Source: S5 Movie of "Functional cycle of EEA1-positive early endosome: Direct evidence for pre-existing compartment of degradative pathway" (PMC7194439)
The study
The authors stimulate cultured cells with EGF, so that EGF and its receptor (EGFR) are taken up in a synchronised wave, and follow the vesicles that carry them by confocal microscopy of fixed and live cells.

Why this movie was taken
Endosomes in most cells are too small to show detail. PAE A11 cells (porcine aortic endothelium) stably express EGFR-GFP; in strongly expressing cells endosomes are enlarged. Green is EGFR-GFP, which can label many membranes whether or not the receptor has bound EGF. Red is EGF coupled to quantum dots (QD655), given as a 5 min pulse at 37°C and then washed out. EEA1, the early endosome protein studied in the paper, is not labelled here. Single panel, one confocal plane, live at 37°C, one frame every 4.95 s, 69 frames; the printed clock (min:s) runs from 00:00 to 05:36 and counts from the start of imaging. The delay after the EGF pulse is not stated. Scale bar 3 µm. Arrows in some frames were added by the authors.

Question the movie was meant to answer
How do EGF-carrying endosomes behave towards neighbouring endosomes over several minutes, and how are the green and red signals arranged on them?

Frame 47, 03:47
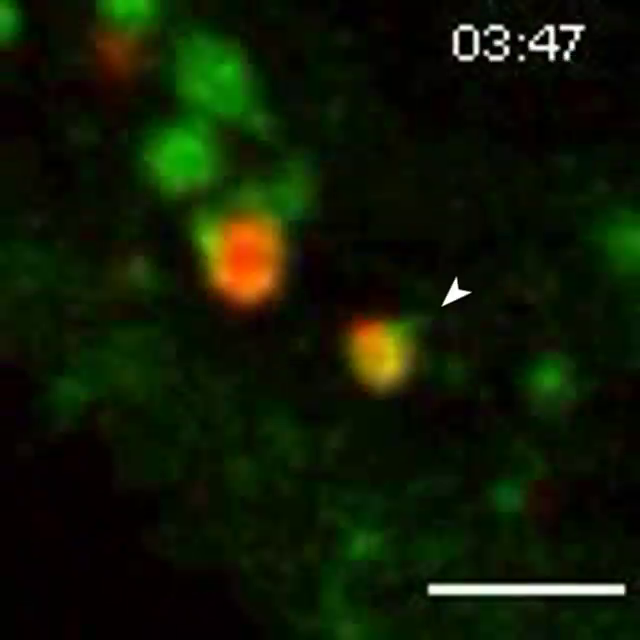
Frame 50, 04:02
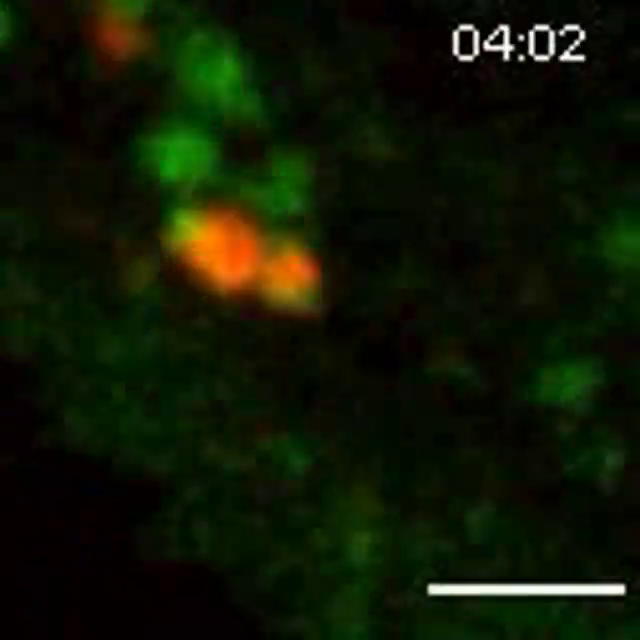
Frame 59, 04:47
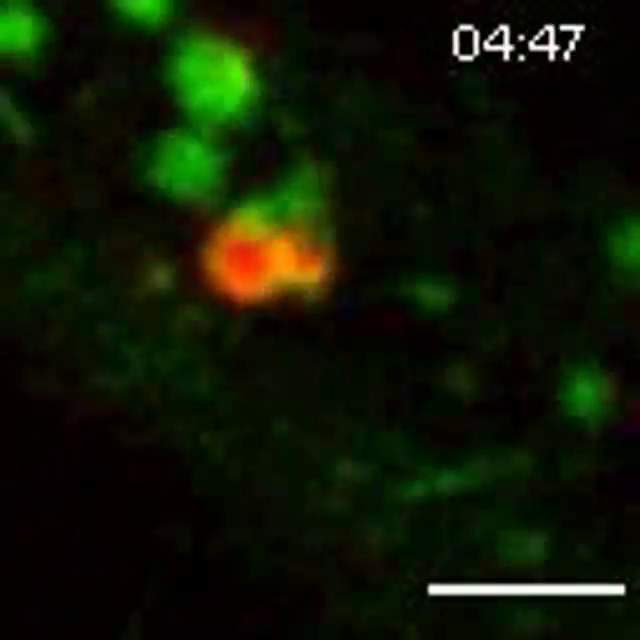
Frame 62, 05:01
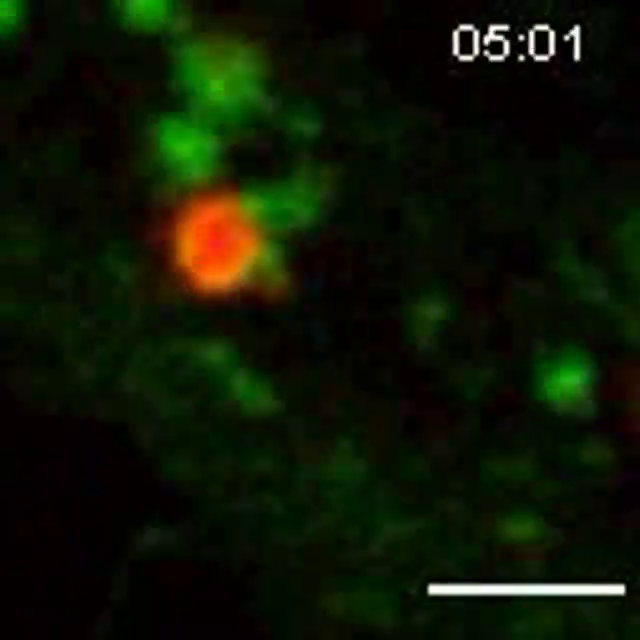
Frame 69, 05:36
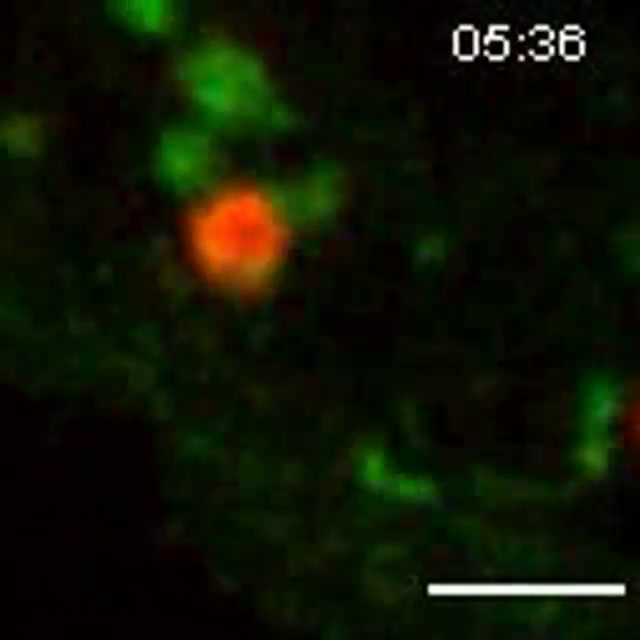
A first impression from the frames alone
After probable fusion, EGF contents unite within about 5-10 s but an EGFR-rich domain stays on one side for about 35 s. Frames: the waist and the EGFR-rich band at the junction are present at 04:47 and gone by 04:52-04:56, leaving one EGF-QD core. An EGFR-rich process or shoulder persists where the smaller endosome was until about 05:31, and only a slight bulge remains at 05:36. Established: a freely diffusing receptor should spread over a roughly 1.4 µm body in seconds. Inference: luminal content and receptor membrane may merge on different schedules, with receptor held in a tubule, a clustered domain, a narrow neck or unincorporated membrane. This is not a simple one-step merger. It could let a fused endosome keep a separate receptor exit site. There is only one event, near the resolution limit.

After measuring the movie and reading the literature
Receptor-rich bump on a just-merged endosome
In the one merger filmed, a bright bump of EGF receptor sits on one side of the joined endosome for about 35 seconds, but it grows before it disappears and a similar patch had sat elsewhere on the larger endosome, so the movie does not show that receptor membrane simply mixes more slowly than the contents.

What cannot be tested comes first. This is one merger of one with receptor label, in a single plane near the resolution limit. Whether the bump is part of the endosome, and whether its receptor came from the partner, needs 3D imaging, photobleaching or a tubule marker.

Two EGF-filled endosomes stay waisted for about 50 s, then become one round body between 04:47 and 04:56. The merger is well supported: the single body's area (about 1.70 um2) exceeds that of the larger partner (1.28) and lies between volume- and surface-conserving predictions (1.56 and 1.90), and summed EGF matches a combined body, though red is near saturation.

A receptor-rich bump then sits on the partner's side. The first reader took it as receptor membrane mixing more slowly than contents. Its time course does not favour that. Compared with the neighbour-free side of the rim, it is 1.44 at 04:52, 2.05 at 05:21 and 1.11 at 05:36; the rise holds in 6 of 6 analysis settings. Receptor delayed only by slow mixing should fall from the start.

Several measurements pull the other way. The bump is present from the first round frame. The partner's sector was already receptor-rich at f53-58 (up to 1.83), so the lower values at f60-62 may be a dip in an older domain. Mean sector signal rises less steeply. The green and red centres differ by up to 0.15 um. For these reasons a retained partner domain is kept at about 20%.

The same endosome bore one sustained receptor patch facing away from the partner (f47-55) and one brief spot (f27-28). One-sided patches therefore need not lie at the partner's site, although the sustained one overlaps docking and may be an attached neighbour. EGF is not cleanly excluded from the bump either: outer red equals the opposite side in some frames and is about twice as high in f65-67.

The most likely reading, about 50%, is a transient receptor-rich bud or tubule that builds up on the merged endosome. A docking green vesicle is next, at about 23%. Cause and function, including a separate exit site, are untested.

The source paper names the movie as fusion, marks an EGFR tubule before it, and argues for lasting domains; the figures opened do not show this bump. Neck relaxation over 20-50 s and EGFR clusters on endosomes are published. What remains is a single descriptive detail, of modest interest.

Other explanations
1. Separate green vesicle or tubule docking or crossing the plane, about 23%. For: EGFR-GFP labels many membranes, green carriers move nearby, signal drops within 5 s at f68-69. Against: same angle and contact while the body moves.
2. EGFR domain kept from the partner (first reader), about 20%, raised after a check. For: same side, present from f60, partner-sector EGFR high at f53-58. Against: a pure slow-mixing remnant should fall, but it rises; domains also occur elsewhere on the rim.
3. Defocus, tilt or the lag between separately excited colours, about 7%. For: green fluctuates and green and red centres differ by up to 0.15 um. Against: rim median is 88-122 over f60-69, angle is constant, and the offset does not follow the direction of movement.
False fusion by overlap in z: unlikely, area and sum match a combined body.

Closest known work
Nearest: PMC7194439 (source, passages opened): same merger, EGFR tubule before it, lasting endosome domains. Left as new: only that one bump appears and grows on the partner's side after this merger.
PMC11498936 (passages opened): homotypic late-endosome fusion takes 20-50 s from membrane fusion to one sphere; same time scale, but much larger endosomes and no receptor domain.
PMC4384751 (passages opened): p-EGFR clusters on early endosomes, controlled by Hrs; nanoscale, not followed through a fusion.
Abstract only: PMC9359993 (kiss-and-run on sorting endosomes), PMC6062606 (repeated transient ESCRT recruitment).

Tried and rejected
Decaying remnant: tested by time course, rises over f60-66, but not from zero. False fusion by z overlap: area and red sum argue against. Repeated frames: none. Focus: rim median fairly steady. Colour offset: found, up to 0.15 um, without link to motion; my earlier statement that the green ring is concentric with red is withdrawn. My earlier statement that the shoulder is EGF-poor is narrowed to some frames. Second EGFR-labelled fusion: none clear in S7 frames viewed.

